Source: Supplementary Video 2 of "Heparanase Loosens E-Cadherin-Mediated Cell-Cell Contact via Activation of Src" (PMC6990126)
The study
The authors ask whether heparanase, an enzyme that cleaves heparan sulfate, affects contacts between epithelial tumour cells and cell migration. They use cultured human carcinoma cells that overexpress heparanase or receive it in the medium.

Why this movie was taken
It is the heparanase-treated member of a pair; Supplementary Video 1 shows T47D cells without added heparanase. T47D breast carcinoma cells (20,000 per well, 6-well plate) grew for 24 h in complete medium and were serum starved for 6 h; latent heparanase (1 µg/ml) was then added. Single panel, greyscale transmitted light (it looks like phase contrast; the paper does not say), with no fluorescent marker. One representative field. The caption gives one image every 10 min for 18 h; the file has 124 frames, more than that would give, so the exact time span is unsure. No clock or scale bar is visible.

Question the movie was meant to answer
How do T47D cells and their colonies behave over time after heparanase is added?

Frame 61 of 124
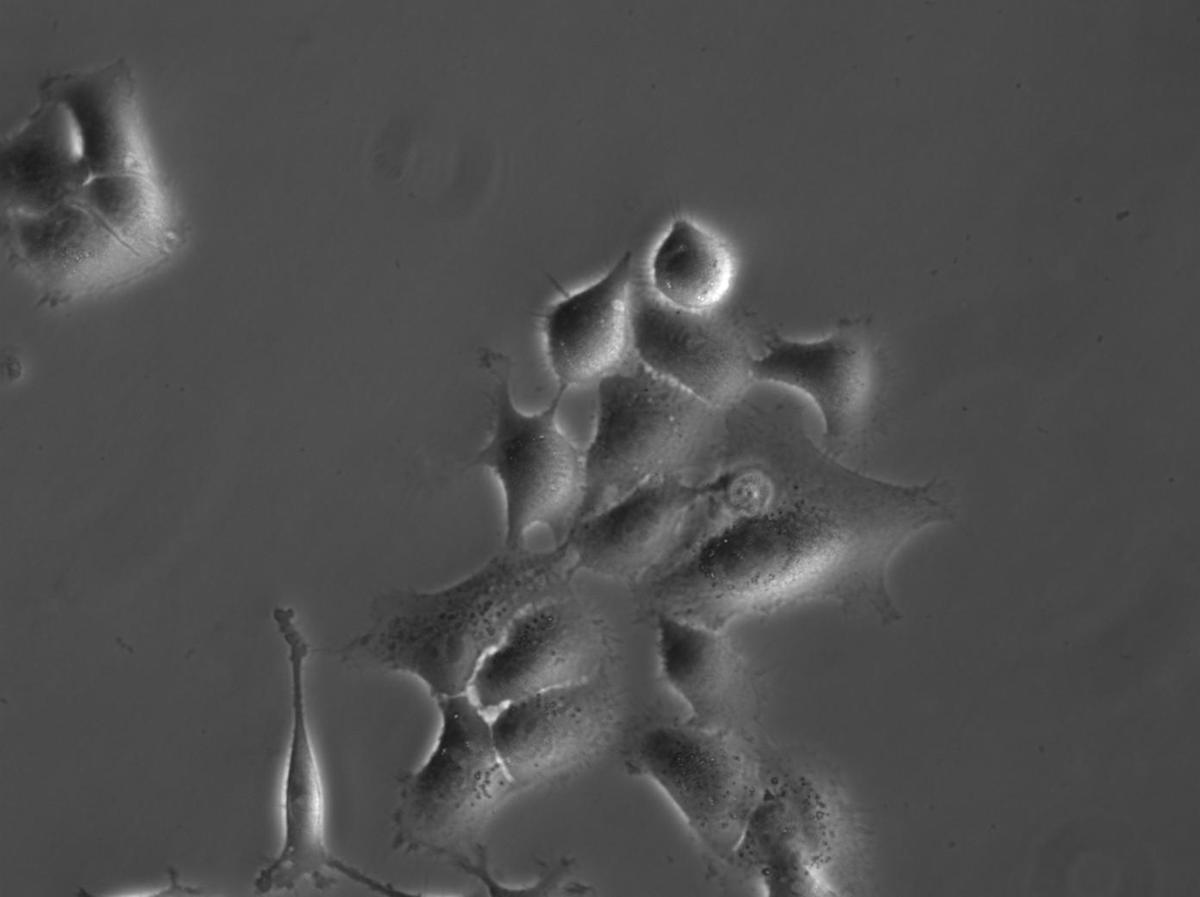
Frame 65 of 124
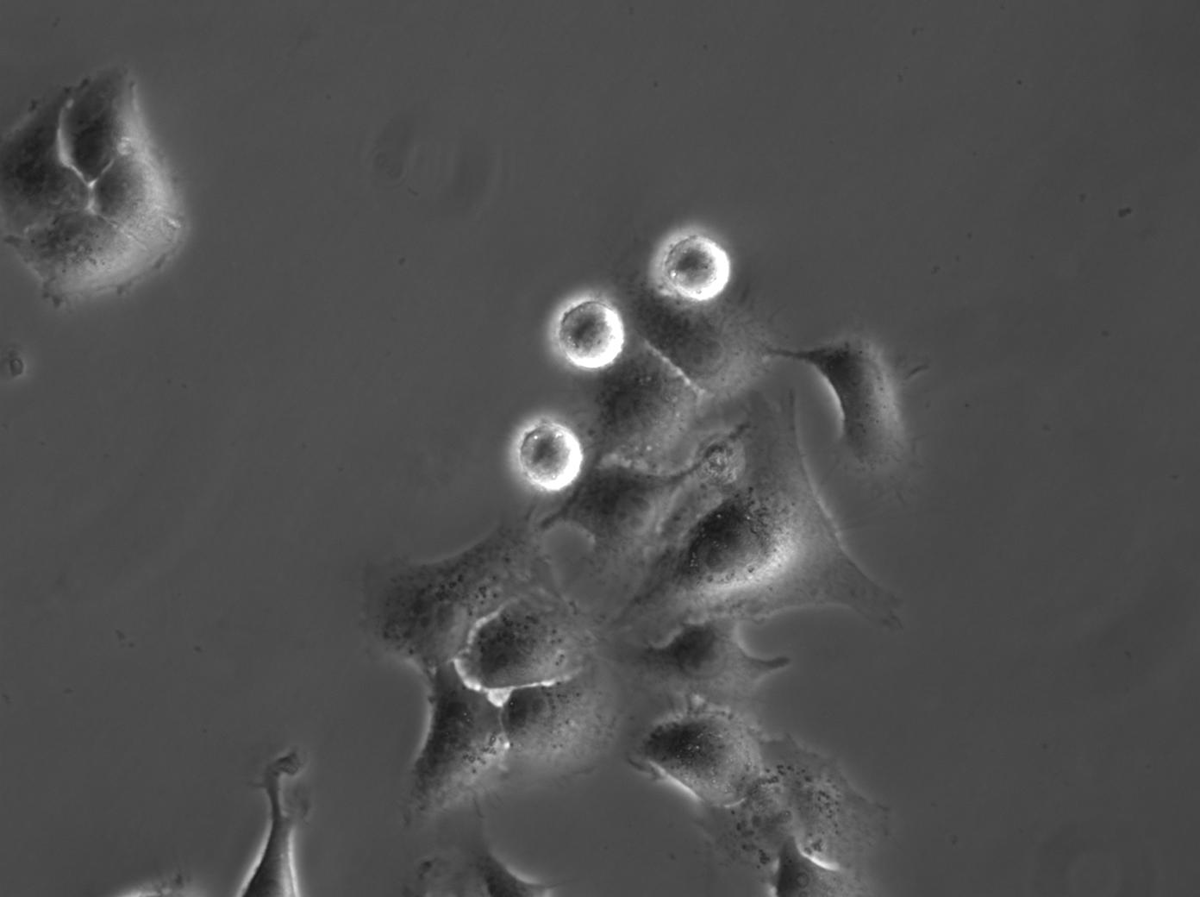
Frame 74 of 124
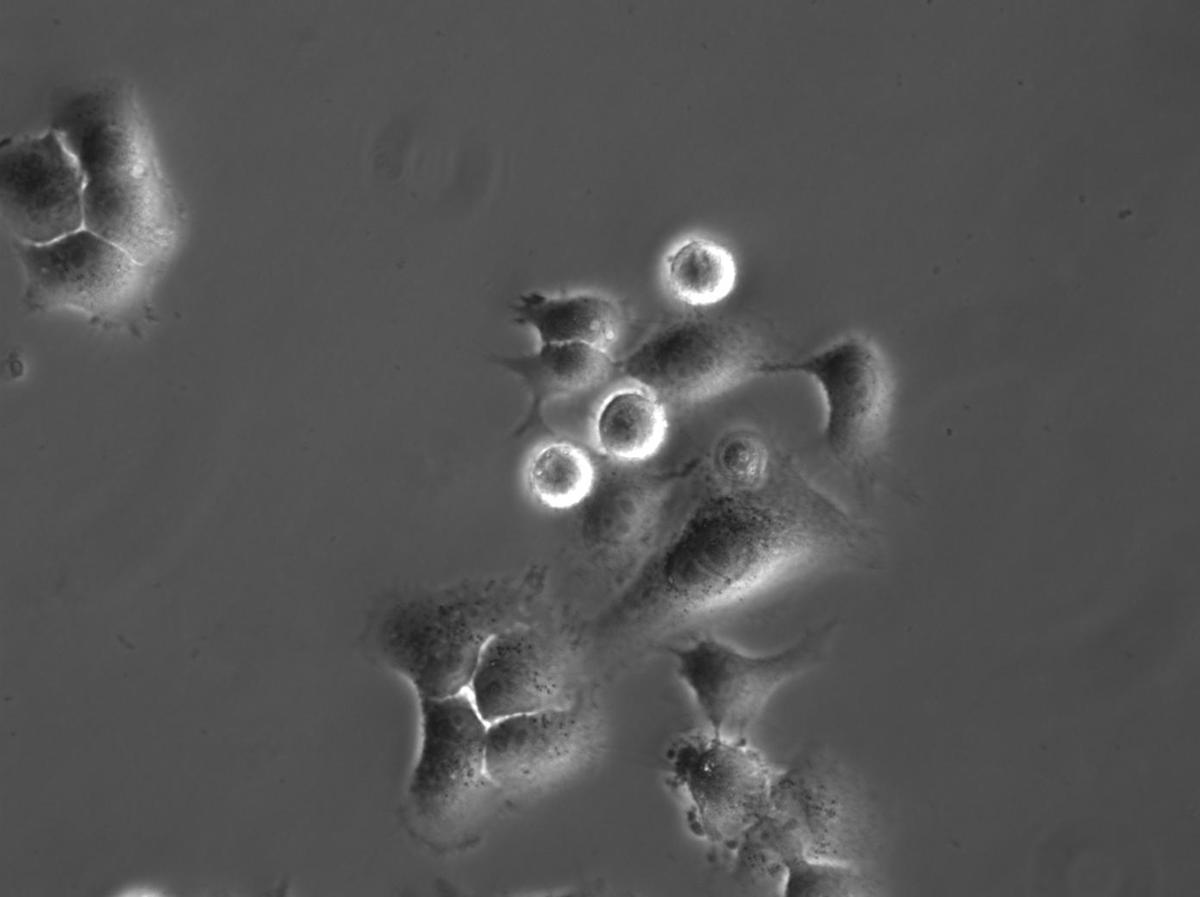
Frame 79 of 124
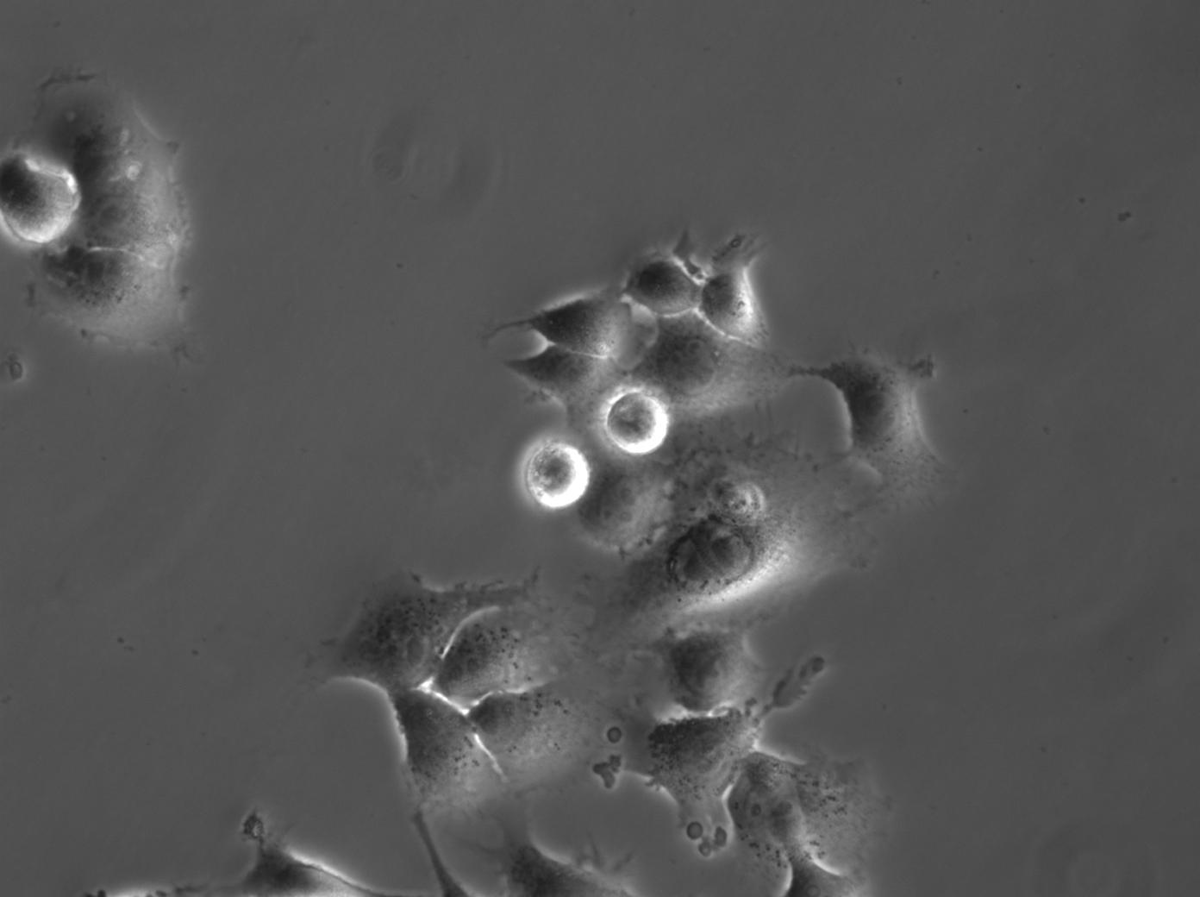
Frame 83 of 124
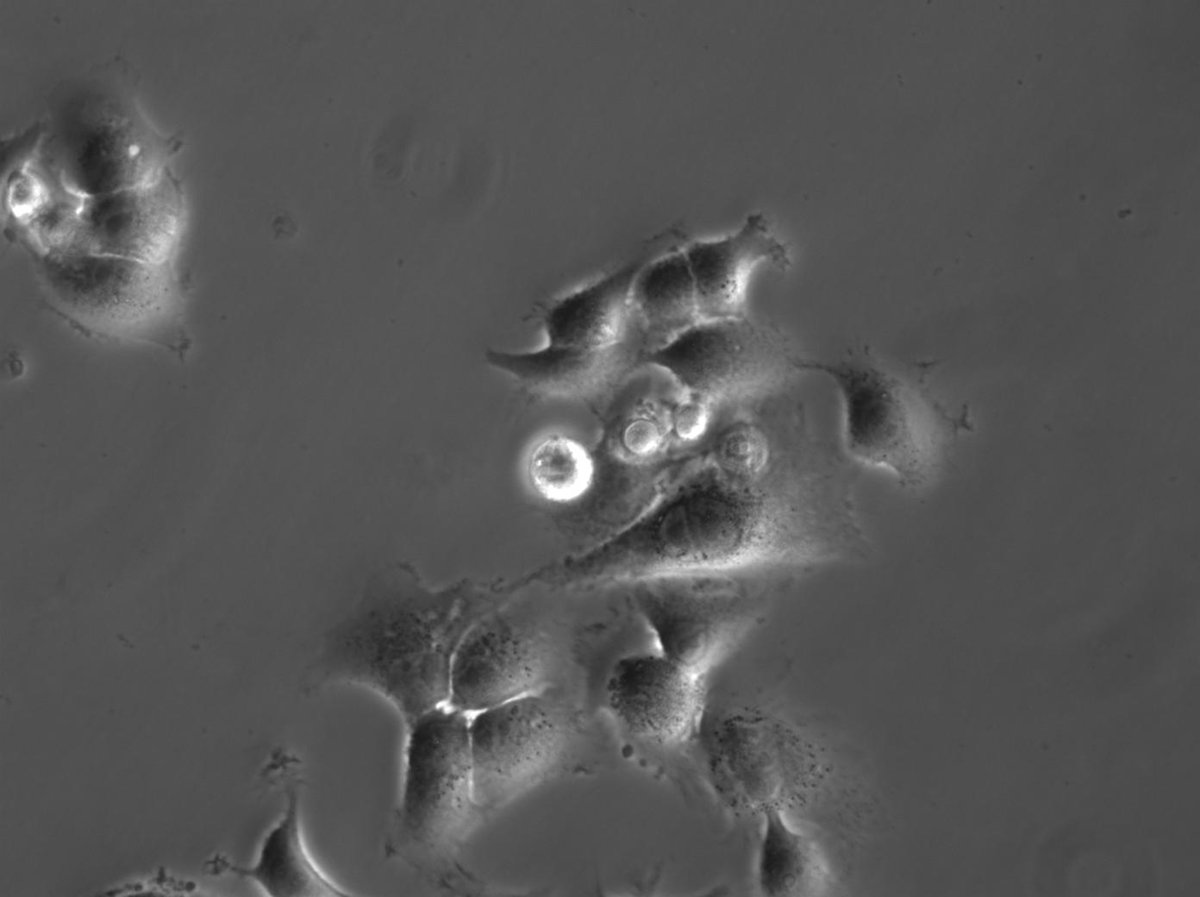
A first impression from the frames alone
Mitotic rounding is long early and short late in the same field. Seen: one cell is round from before frame 1 to about 14. The upper-flank spheres round at about 60-64 and divide at about 72, 76 and 88. Cells rounding from 94 onward usually divide within about 3-7 frames. All visibly complete division and their daughters flatten. Inference: a transient mitotic delay, through slow chromosome attachment or checkpoint satisfaction, affects one cohort and then disappears. Recovery from serum starvation, a lineage defect, weak edge anchorage or a passing effect of treatment could each cause it. Light or temperature stress is less likely to produce a delay that improves with time. The background does not predict this.

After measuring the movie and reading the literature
Neighbouring cell groups divide at different speeds
In one film of breast cancer cells, eight dividing cells from the loose part of the main island stay round for 7 to 24 frames while eight from two other patches take 2 to 4, and because those patches only divide late, mitosis seems to speed up with time.

The first reader saw that dividing cells stay round a long time early and briefly late, and proposed a mitotic delay that fades. The events are real. On the main island's upper flank four cells round at frames 61-73 and divide after 15, 10, 24 and 9 frames, with compatible ring tracking. Three earlier cells of that island take 9-11. Cells of the former four-cell group and the upper-left colony take 2-4. Pooled over 16 events, duration falls with onset (rho -0.66, p=0.005).

But patch and time are confounded. Eight of eight events in the loose part of the main island take 7-24 frames; eight of eight in the other two patches take 2-4. The latter do not divide before frame 79, so their early behaviour cannot be known.

The evidence against my reading comes first. The loose cells look stellate and the others flat, yet a crude automated measure of appearance before rounding did not separate them (p=0.12-0.80), so the property that divides the groups is not established. Within the loose set the two latest events, 9 and 7 frames, are the shortest or tied near it (p=0.09), so some shortening with time is possible. The grouping was made after seeing the data, in one field, and related cells may not be independent.

The evidence for it is time-matched. From frame 73 on, two of two loose-set events are longer than eight of eight others (p=0.044). An upper-left cell divides in three frames while two upper-flank cells are still round, and an upper-flank cell takes seven frames at 112-119 while a colony cell starting at 112 takes four. A field-wide delay predicts neither. In untreated Video 1 there is no trend (rho +0.08, 15 events); 13 take 2-6 frames and two are long, one of them late.

I conclude, at about 0.62, that patch identity matters more than elapsed time. Cause is untested: subclone, ploidy, adhesion and heparanase all remain open, and the loose cells are present in frame 1. The paper, read in full with every figure, does not time mitosis. Slower mitosis in poorly cohesive mammary cells is known, 98 against 62 min (PMC10729819), and normal mitosis is short and constant (PMC5077699). A useful test would time mitosis with H2B against E-cadherin and ploidy in many treated and untreated fields.

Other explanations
1. Transient delay that fades (starvation recovery or passing treatment effect), 0.20. For: pooled rho -0.66; in the first set 9-24 before 65, then 9 and 7 (p=0.09); the two could combine, with K partly recovered. Against: 1 of 1 second-set event inside the delay window takes 3 frames; K and censored L stay longer than contemporaries; no trend in 15 control events.
2. Free-edge anchorage alone, 0.05. For: A, B, C and the spindle cells border free space. Against: F and G do too and take 4; D is largely enclosed and takes 9. Empty-surround measure p=0.12, rho with duration +0.48, p=0.08, so a contribution is not excluded.
3. Frame-interval change or missing frames, 0.02. Long and short events overlap in the same frames.
4. Chance with few, possibly related cells and a grouping made after seeing the data, 0.10. Related cells may not be independent, so p values are optimistic.
5. Death or detachment instead of mitosis, 0.01 for main-movie counted events: they cleave and daughters re-spread. In the control one counted event (108→114) has an uncertain outcome.

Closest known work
Nearest, opened by passages: PMC10729819. Low-density MCF-10A cells with disrupted junctions take about 98 min from nuclear envelope breakdown to cytokinesis against about 62 min in polarised monolayers. Same: less cohesive mammary cells divide more slowly. Differs: separate cultures, markers, a 1.6-fold difference. Left as new: a larger difference between patches of one T47D field, with cohesion unmeasured.
PMC5077699, opened by passages: mitosis averages about 42-45 min and is very constant; 10-min imaging does not change that. If frames are 10 min, the second set (20-40 min) fits and the first (70-240 min) does not.
PMC5369993, abstract opening only: sarcoma lines mix diploid and motile tetraploid cells. Not opened.
PMC13360948, opened by passages: T47D spindles; no baseline mitotic duration in those passages.
Checks found no paper on heparanase and mitotic duration; two further searches were blocked by the limit.

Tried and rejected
Image measures of pre-mitotic appearance, 14 events at approximate hand-read positions in a 65-px disc, failed to separate the groups; they are crude and include neighbours, and no positive control was run, so this neither supports nor excludes a morphological difference. Ring segmentation recovers isolated spheres but misses events touching neighbours. Treated against control overall is inconclusive (p=0.11); the second set matches the control (p=0.73). Excluded: the cell dividing at frame 2, a bottom-edge cell at about 106-111, censored L except where stated, and persistently round control cells. Lineages were followed only at 2-4 frame spacing.

